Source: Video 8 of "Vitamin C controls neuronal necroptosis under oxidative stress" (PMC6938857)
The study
The authors load cultured neuronal cells with vitamin C (ascorbic acid, 200 µM for 36 h), expose them briefly to hydrogen peroxide (0.5 mM for 30 min in cell lines, then removed) so that the vitamin is oxidised inside the cells, and study how the cells respond.

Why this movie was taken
It is the long-duration live recording of mouse N2a neuroblastoma cells, complementing shorter movies. The caption does not restate the treatment; it is presumably the protocol above. Red, MitoTracker CMXRos, mitochondria (the paper uses its signal as a readout of mitochondrial activity); green, phalloidin Alexa 488, and blue, TOPRO-3, both added as indicators of plasma membrane integrity, labelling a cell when its membrane lets them in. The grey background appears to be transmitted light (not stated). Single panel. Confocal, 63x oil objective, z-stacks over time, 37 °C. Frame interval, total duration and scale are not given for this movie.

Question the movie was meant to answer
Over a long recording, do cell shape, mitochondrial signal and plasma membrane integrity change, and if so how, when and in which cells?

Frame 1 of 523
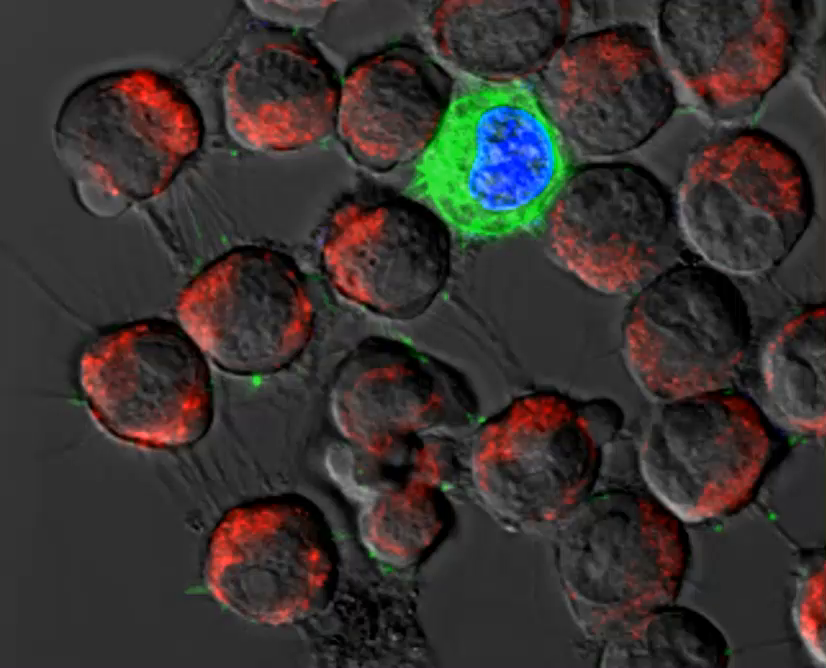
N2a neuroblastoma cells depend on mitochondria that hold a membrane potential, an actin cortex that sets cell shape, and a plasma membrane that keeps ions and large molecules apart. MitoTracker CMXRos accumulates in polarised mitochondria, while phalloidin (F-actin) and TOPRO-3 (nucleic acid) should label only cells whose membrane has failed. Peroxide presumably oxidises the loaded ascorbate to dehydroascorbic acid; cells generally recycle this using glutathione and NADPH, so the experiment probes whether they withstand that load.

Most cells here still exclude both dyes and retain CMXRos-labelled mitochondria, packed in a crescent beside the nucleus, so barrier and mitochondrial potential seem largely preserved. They are already round, however, with thin fibres tethering several to the substrate, probably retraction fibres left as spread cells pulled in. A few carry smooth blebs, suggesting local detachment of membrane from cortex, and one cluster is lobed into smaller bodies yet still excludes TOPRO-3.

One cell has lost its barrier: phalloidin fills its cytoplasm, TOPRO-3 its nucleus, and no mitochondrial signal is evident. Its nucleus is large and indented but unfragmented, which fits lytic death better than classical apoptosis, though the cause is unknown. Small phalloidin spots around intact cells probably mark exposed actin in fibres or debris.

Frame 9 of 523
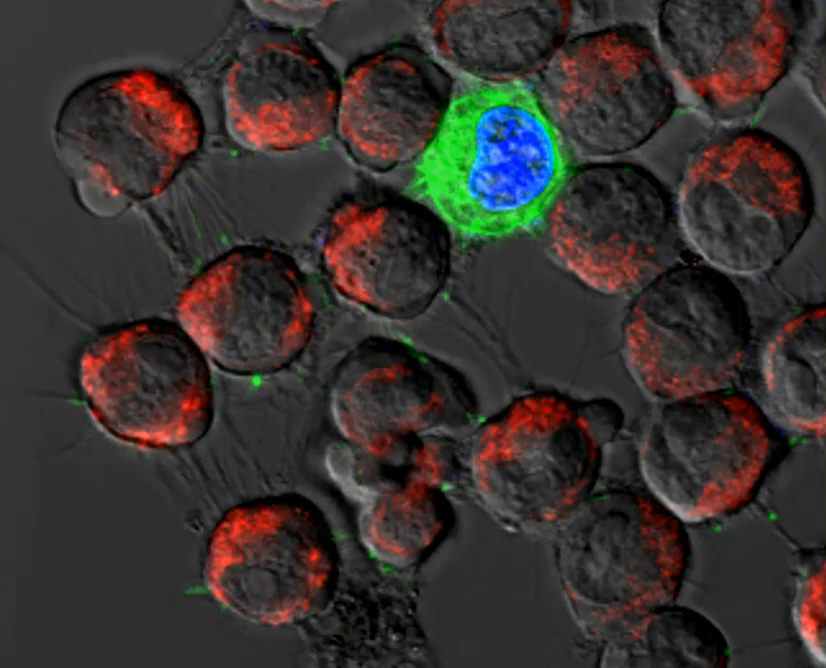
The N2a cells offer no new evidence over this stretch, because the same recorded image stays on screen from frame 1 to frame 9. The unchanged barrier, CMXRos-labelled mitochondria, blebs and tethers therefore do not show that the cells are holding steady, and the sealed neighbours of the dead cell do not yet show that its rupture fails to spread.

What this image does give is the starting state. In the dead cell, phalloidin and TOPRO-3 are already strong, which suggests that the dyes had largely reached their actin and nucleic acid targets before recording began. CMXRos is unequal among sealed cells: those along the free edge of the group carry the brightest mitochondria, and several cells deeper in the group are much dimmer. That probably reflects higher mitochondrial potential or more mitochondria at loading, although focal depth and dye access could contribute.

In other cells, active blebs typically swell and are pulled back by actomyosin within a minute or two. With no elapsed time here and no stated frame interval, I cannot say whether these blebs are active or stalled.

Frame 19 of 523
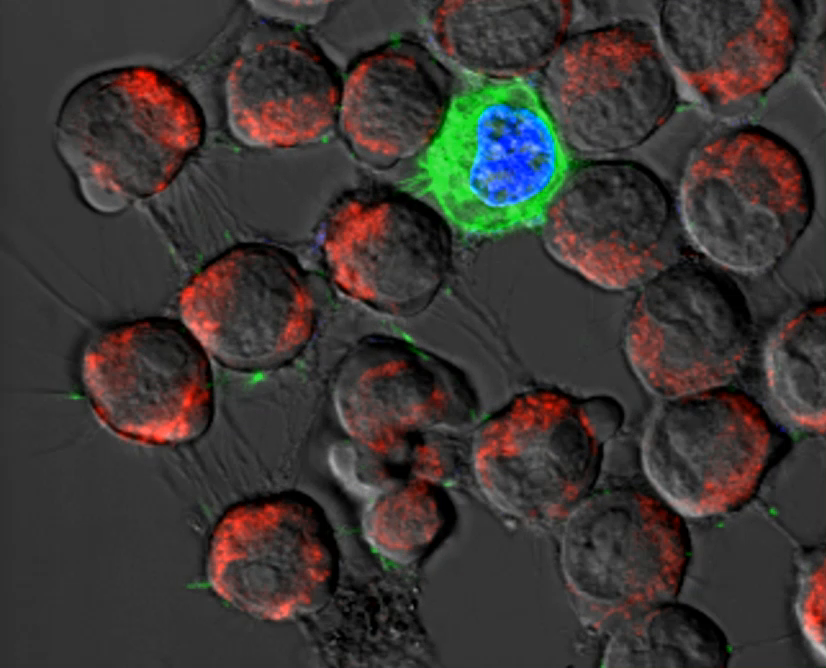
The N2a population is still holding steady: no new cell admits phalloidin or TOPRO-3, and each intact cell keeps its CMXRos-labelled mitochondria beside the nucleus. The slight differences in mitochondrial texture and granules at the end fit a small focal shift better than a change in membrane potential. The blebs and the lobed cluster also persist without clear growth, retraction or separation, so I see no progression toward rupture.

The dead cell keeps its outline, with phalloidin on short spikes at its edge and TOPRO-3 confined to the nucleus. Its F-actin scaffold and chromatin therefore outlast the permeability barrier, and the nucleus is not visibly breaking up or spilling its DNA.

A small TOPRO-3 patch clings to the outside of a neighbour whose own nucleus stays unlabelled. It probably marks nucleic acid in adherent debris, so it should not be counted as membrane failure.

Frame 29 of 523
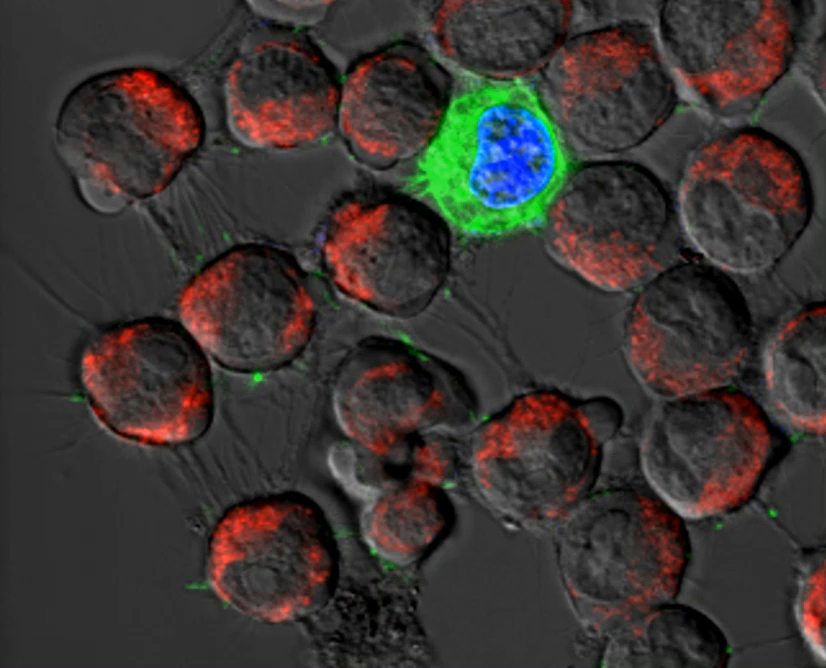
The N2a cells remain in the same state: every cell that excluded phalloidin and TOPRO-3 still does, the blebs and lobed cluster persist, and the rounded cells stay anchored by the same fibres. Those fibres neither detach nor shorten clearly, so the cells are neither letting go of the substrate nor visibly respreading. The phalloidin spot below one intact cell looks more compact, but this could be focus and does not indicate dye entry.

The mitochondria keep their clustered distribution. CMXRos signal is lower by somewhat under a tenth in the free-edge cells and their nearest neighbours and not elsewhere, a difference still too close to focal variation to call a loss. The dye's chemistry also limits the reading: CMXRos loads according to membrane potential but binds protein thiols and can be retained after depolarisation (PMC11083894), so the signal shows mitochondria that were polarised during loading more securely than it shows their present potential. The plasma membrane barrier is the firmer evidence that these cells have not yet ruptured.

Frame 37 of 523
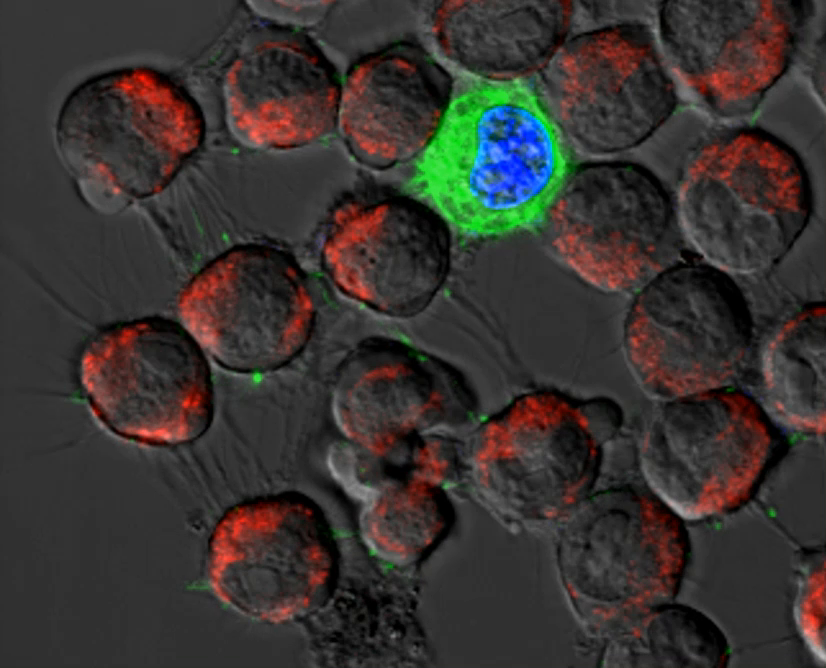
The N2a cells keep their barrier while their mitochondrial signal starts to diverge: no further cell admits phalloidin or TOPRO-3, the rounded cells keep their tethers, and the blebs and lobed cluster neither grow nor resolve. Dye entry remains all-or-none, with one fully labelled cell and no neighbour showing the faint nuclear TOPRO-3 expected of an early or partial leak.

CMXRos signal is now about 11 to 19% below its starting level in the free-edge cells, the two cells behind them and the one beside the lobed cluster, whereas most cells around and beyond the dead one have lost less than a tenth. Bleaching should remove a similar fraction from similarly lit cells, so it does not readily explain the difference. Falling mitochondrial retention of dye in these cells is possible, but a local focal change remains a rival over so few recorded images. The TOPRO-3 patch on the dead cell's neighbour has faded, probably with focus.

Inside the dead nucleus, TOPRO-3 still outlines a chromatin rim around clumps and unlabelled gaps, but its label is down by about an eighth. The nucleus keeps its shape, so the scaffold is holding while dye or chromatin signal begins to fall.

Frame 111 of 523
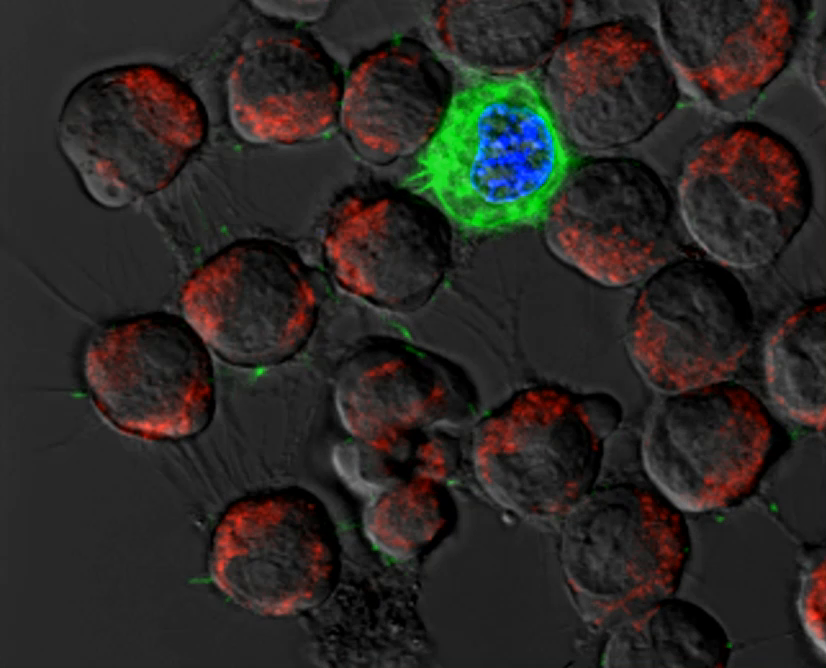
The N2a population keeps its barrier while mitochondrial signal falls selectively: no additional cell admits phalloidin or TOPRO-3, but CMXRos in the free-edge cells is down to about 60% of its starting level and in their nearest inner neighbours, and the cell beside the lobed cluster, to about 70%. Most cells around and beyond the dead one keep roughly 80 to 100%. Mitochondria stay on the same side of each cell throughout. Shared bleaching cannot produce such unequal fractions, so the edge cells are probably losing dye from failing mitochondria, although light-driven damage to the most heavily loaded mitochondria is another possible cause.

Blebs, tethers and the lobed cluster persist, so the rounded cells show neither clear recovery of shape nor progression to rupture.

The dead cell's nucleus has lost about a third of its TOPRO-3. Its shape holds, but the label thins between chromatin clumps and the gaps widen, while phalloidin keeps most of its strength and resolves curved actin bundles and edge spikes. A simple focal shift should not dim the nucleus steadily, so bleaching of TOPRO-3, dye release or loss of DNA is more likely.

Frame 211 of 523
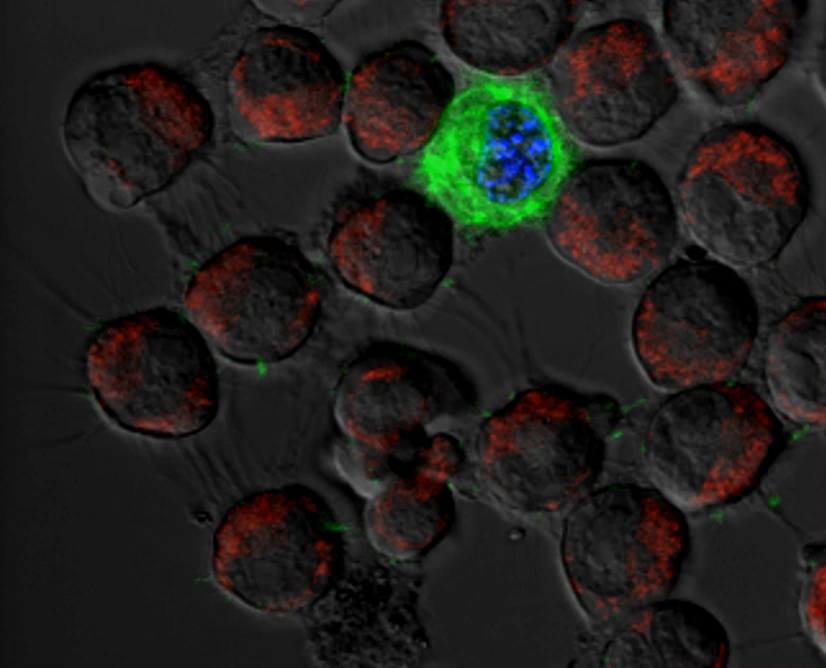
The N2a cells continue to hold their barrier: phalloidin and TOPRO-3 still fill only the cell that had already failed, and its immediate neighbours on all sides remain sealed. Nor do the survivors respread. They stay round on the same tethers, so overall cell shape has neither recovered nor collapsed.

Mitochondrial decline is now plainly uneven. CMXRos is down to 30 to 40% of its starting level in the free-edge cells, the two cells behind them and the one beside the lobed cluster, but most cells around and beyond the dead one keep 60 to 90%. Bleaching may contribute to the smaller, shared loss; the extra fall points to dye leaving or being destroyed in particular cells' mitochondria, well before any of them ruptures.

The outermost cell's bleb is becoming shallower as its base broadens into the cell outline, so its membrane is being drawn back into the surface. The lobed cluster is remodelling: one mitochondria-containing lobe looks rounder and more distinct, yet it excludes TOPRO-3 and has not detached.

The dead nucleus has lost more than half its TOPRO-3, leaving discrete chromatin clumps, while phalloidin falls only slightly. Its actin is therefore outlasting the nuclear label.

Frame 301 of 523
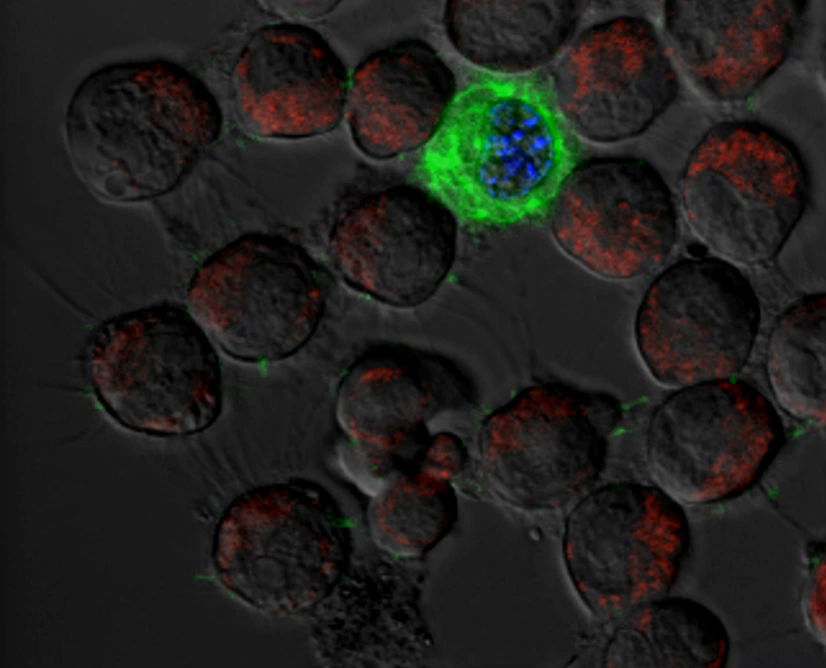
The N2a cells move further apart in mitochondrial state while their barrier holds: phalloidin and TOPRO-3 still fill only the cell that was already dead. CMXRos is down to about 13 to 25% of its starting level in the free-edge cells, the two behind them and the one beside the lobed cluster, where mitochondria become faint and patchy. Most cells around and beyond the dead one keep about half to nine tenths and dense clusters. Mitochondria in the declining cells are probably depolarising or losing dye. A tilted focal plane could contribute, but the mitochondrial clusters fade in place.

The outermost cell has also lost its distinct bleb, which flattened gradually into a smooth, slightly broader outline as clear vesicles appeared beside it. Mild swelling probably drew the bleb's membrane into the cell surface. Its neighbours along the edge look more granular or irregular at the rim, yet remain tethered and sealed, so mitochondrial decline here is occurring without rupture. The dead cell's actin persists, but its nucleus has now lost about three quarters of its TOPRO-3.

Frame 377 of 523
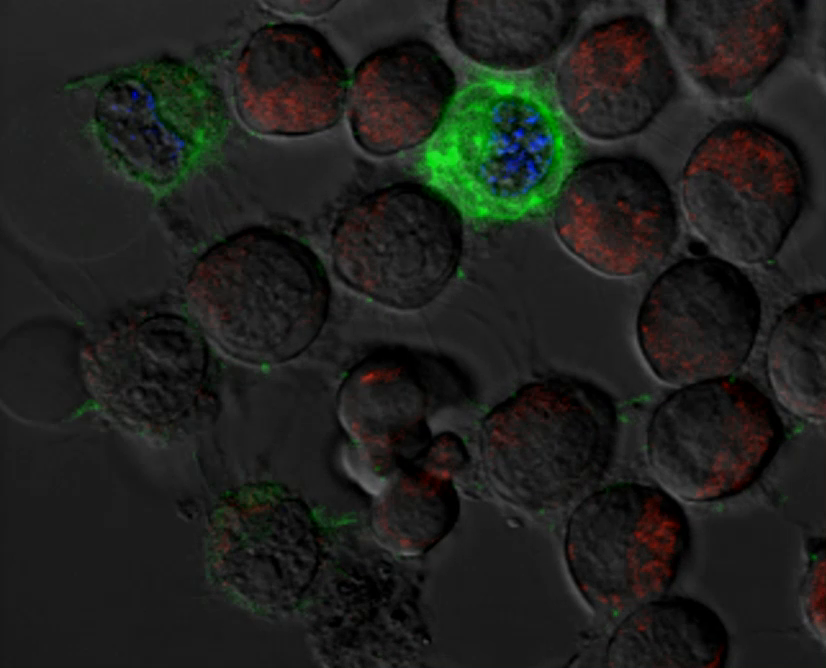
The N2a cells along the free edge are now dying by a lytic route, and the mitochondrial decline noted there preceded rupture, making focal tilt a weaker explanation. The outermost cell puts out a clear balloon while still sealed; the balloon becomes huge as the cell loses nearly all CMXRos signal. Phalloidin then spreads through its shrunken body, and TOPRO-3 marks first one spot and then more chromatin along the nuclear edge, so its barrier fails progressively.

Two other edge cells follow at different times. One extends a growing balloon while its nucleus still excludes TOPRO-3, with the first faint phalloidin appearing only at the end. Between the other and the lobed cluster a balloon rises, and phalloidin begins to enter that cell while the balloon is still visible; the balloon then thins from view. Organelle-free balloons fit water influx lifting membrane off the cortex, probably after ion pumping failed. Intact unfragmented nuclei fit this better than classical apoptosis.

Adjacent sealed cells show dimmer CMXRos and clearer round nuclei, perhaps early swelling. Cells around and beyond the first dead one keep their mitochondrial signal, so contact with a ruptured cell is not enough to kill.

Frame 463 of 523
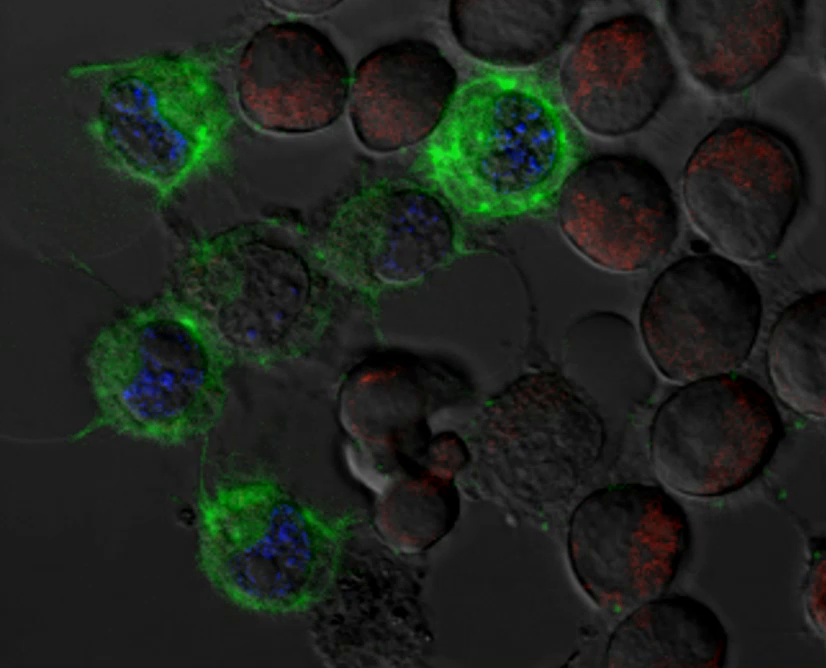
Lytic death is advancing inward from the free edge. The edge cell that was ballooning and the two dim, swollen-looking cells behind it now admit phalloidin and TOPRO-3, supporting the idea that mitochondrial decline and swelling come before rupture. In the two inner cells phalloidin appears in the cytoplasm first, and TOPRO-3 speckles the nucleus one or more recorded images later, the same order as in the edge cells. Phalloidin conjugates are the larger molecules, so this order probably reflects binding and detection rather than pore size. All labelled nuclei remain whole.

The inner cell beside the first dead one had a balloon before dye entered, and that balloon persists, so leakage does not require it to burst. The other inner cell leaks without an obvious balloon.

Beside the lobed cluster, another cell with fading CMXRos turns granular and starts a growing balloon while still excluding TOPRO-3, probably next in sequence. Yet several cells touching the first dead one stay sealed with clear, dimmer CMXRos, suggesting cell-to-cell differences in tolerance rather than simple contact spread.

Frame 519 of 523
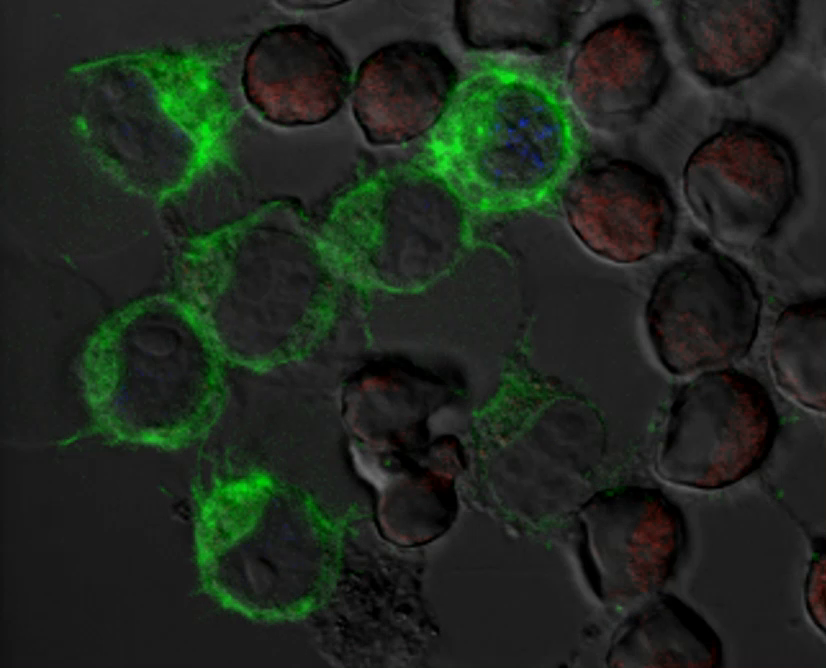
The cell beside the lobed cluster completes the predicted lytic sequence: phalloidin begins to enter while its balloon is still visible, then fills its cytoplasm as the balloon thins from view. Its nucleus becomes large and clear, but takes up no visible TOPRO-3, so missing TOPRO-3 no longer proves a sealed membrane.

The lysed nuclei change in two steps. The edge cells' TOPRO-3 starts falling soon after the interval begins, while the two inner cells are still gaining it. Then, over the last few recorded images, all five lose nearly all of it together as their outlines swell by roughly a tenth in area and chromatin clumps smooth out. The first dead cell keeps some label. Chromatin is probably decondensing and releasing dye; DNA digestion, focus or bleaching could contribute, but bleaching would not enlarge nuclei.

Over the same last images the sealed cells become angular or dented, most losing about a tenth of their cross-section, while keeping CMXRos signal. Rising salt from evaporation could explain both: intact cells would lose water, while exposed chromatin would loosen and bind TOPRO-3 less. That is a guess, but it suggests this final phase may partly reflect culture conditions rather than oxidative injury.

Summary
N2a cells need polarised mitochondria to power ion pumps, an actin cortex to hold shape and a sealed membrane to control water and ion balance. Peroxide presumably oxidised their loaded ascorbate. At frame 1 the cells were already round, and one was dead. CMXRos then fell selectively: by frame 211 the six cells that later died had lost 60 to 70%, most single cells that stayed sealed 10 to 40%. Ballooning began just after 301 in the outermost cell; dye entered it by about 340, then the other edge cells, two inner cells by 463 and the cell beside the lobed cluster by about 480: six new deaths. Mitochondrial decline, swelling or ballooning, then rupture, with whole nuclei, fits lytic death, probably through failed ion pumping. The authors' caption calls it necroptosis, and their shorter N2a movie shows CMXRos falling before phalloidin entry too, but this movie cannot separate necroptosis from other lysis.

The first dead nucleus lost TOPRO-3 steadily from the start, while phalloidin largely persisted. Bleaching, dye release or DNA loss could explain this. Late on, survivors shrank, keeping dim CMXRos.

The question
Yes, all three change, but unevenly, so the movie answers descriptively and only partly as to cause. CMXRos diverges first, detectably by about frame 37 and clearly by 111; bleb flattening and mild swelling follow (about 150 to 300), then ballooning (from about 306) and dye entry (from about 332). Several cells around and beyond the first dead one, and the lobed cluster, exclude both dyes to the end. Late CMXRos loss alone does not foretell rupture, since the cluster and a few others also dim strongly yet stay sealed. CMXRos can be retained after depolarisation (PMC11083894), so it measures present potential weakly. The file repeats about 60 recorded images, 8 or 9 frames each. With no interval, untreated control or confirmed treatment, it cannot give rates or attribute death to oxidised vitamin C.

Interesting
1. Phalloidin precedes TOPRO-3 in all five newly dead cells that take up both, and the sixth shows no visible TOPRO-3. Dye depletion, binding competition or altered chromatin could explain this. I am confident of the order but not the cause. Adding fresh TOPRO-3, a second DNA dye and inert dextrans of known size would separate permeability from binding.

2. The cells brightest in CMXRos at the start tend to die: the six averaged nearly twice the signal of eight single survivors, and the three brightest were the first to admit dye. They also line the free edge, so position and loading are confounded. Light-excited CMXRos can itself depolarise mitochondria and, at high dose, cause necrosis (PMC6009383), so photodamage is a rival to oxidised vitamin C. One survivor matched some doomed cells in brightness, so loading is not sufficient. Confidence is moderate, from one field. Compare unilluminated, dye-free and untreated fields.

3. In the last few images, lysed nuclei swell and lose TOPRO-3 while sealed cells shrink and dent. A rise in medium salt could link these, and some late death might then be a culture effect. The coincidence is clear, the explanation speculative. Measure osmolarity, repeat with evaporation blocked, and add salt deliberately.

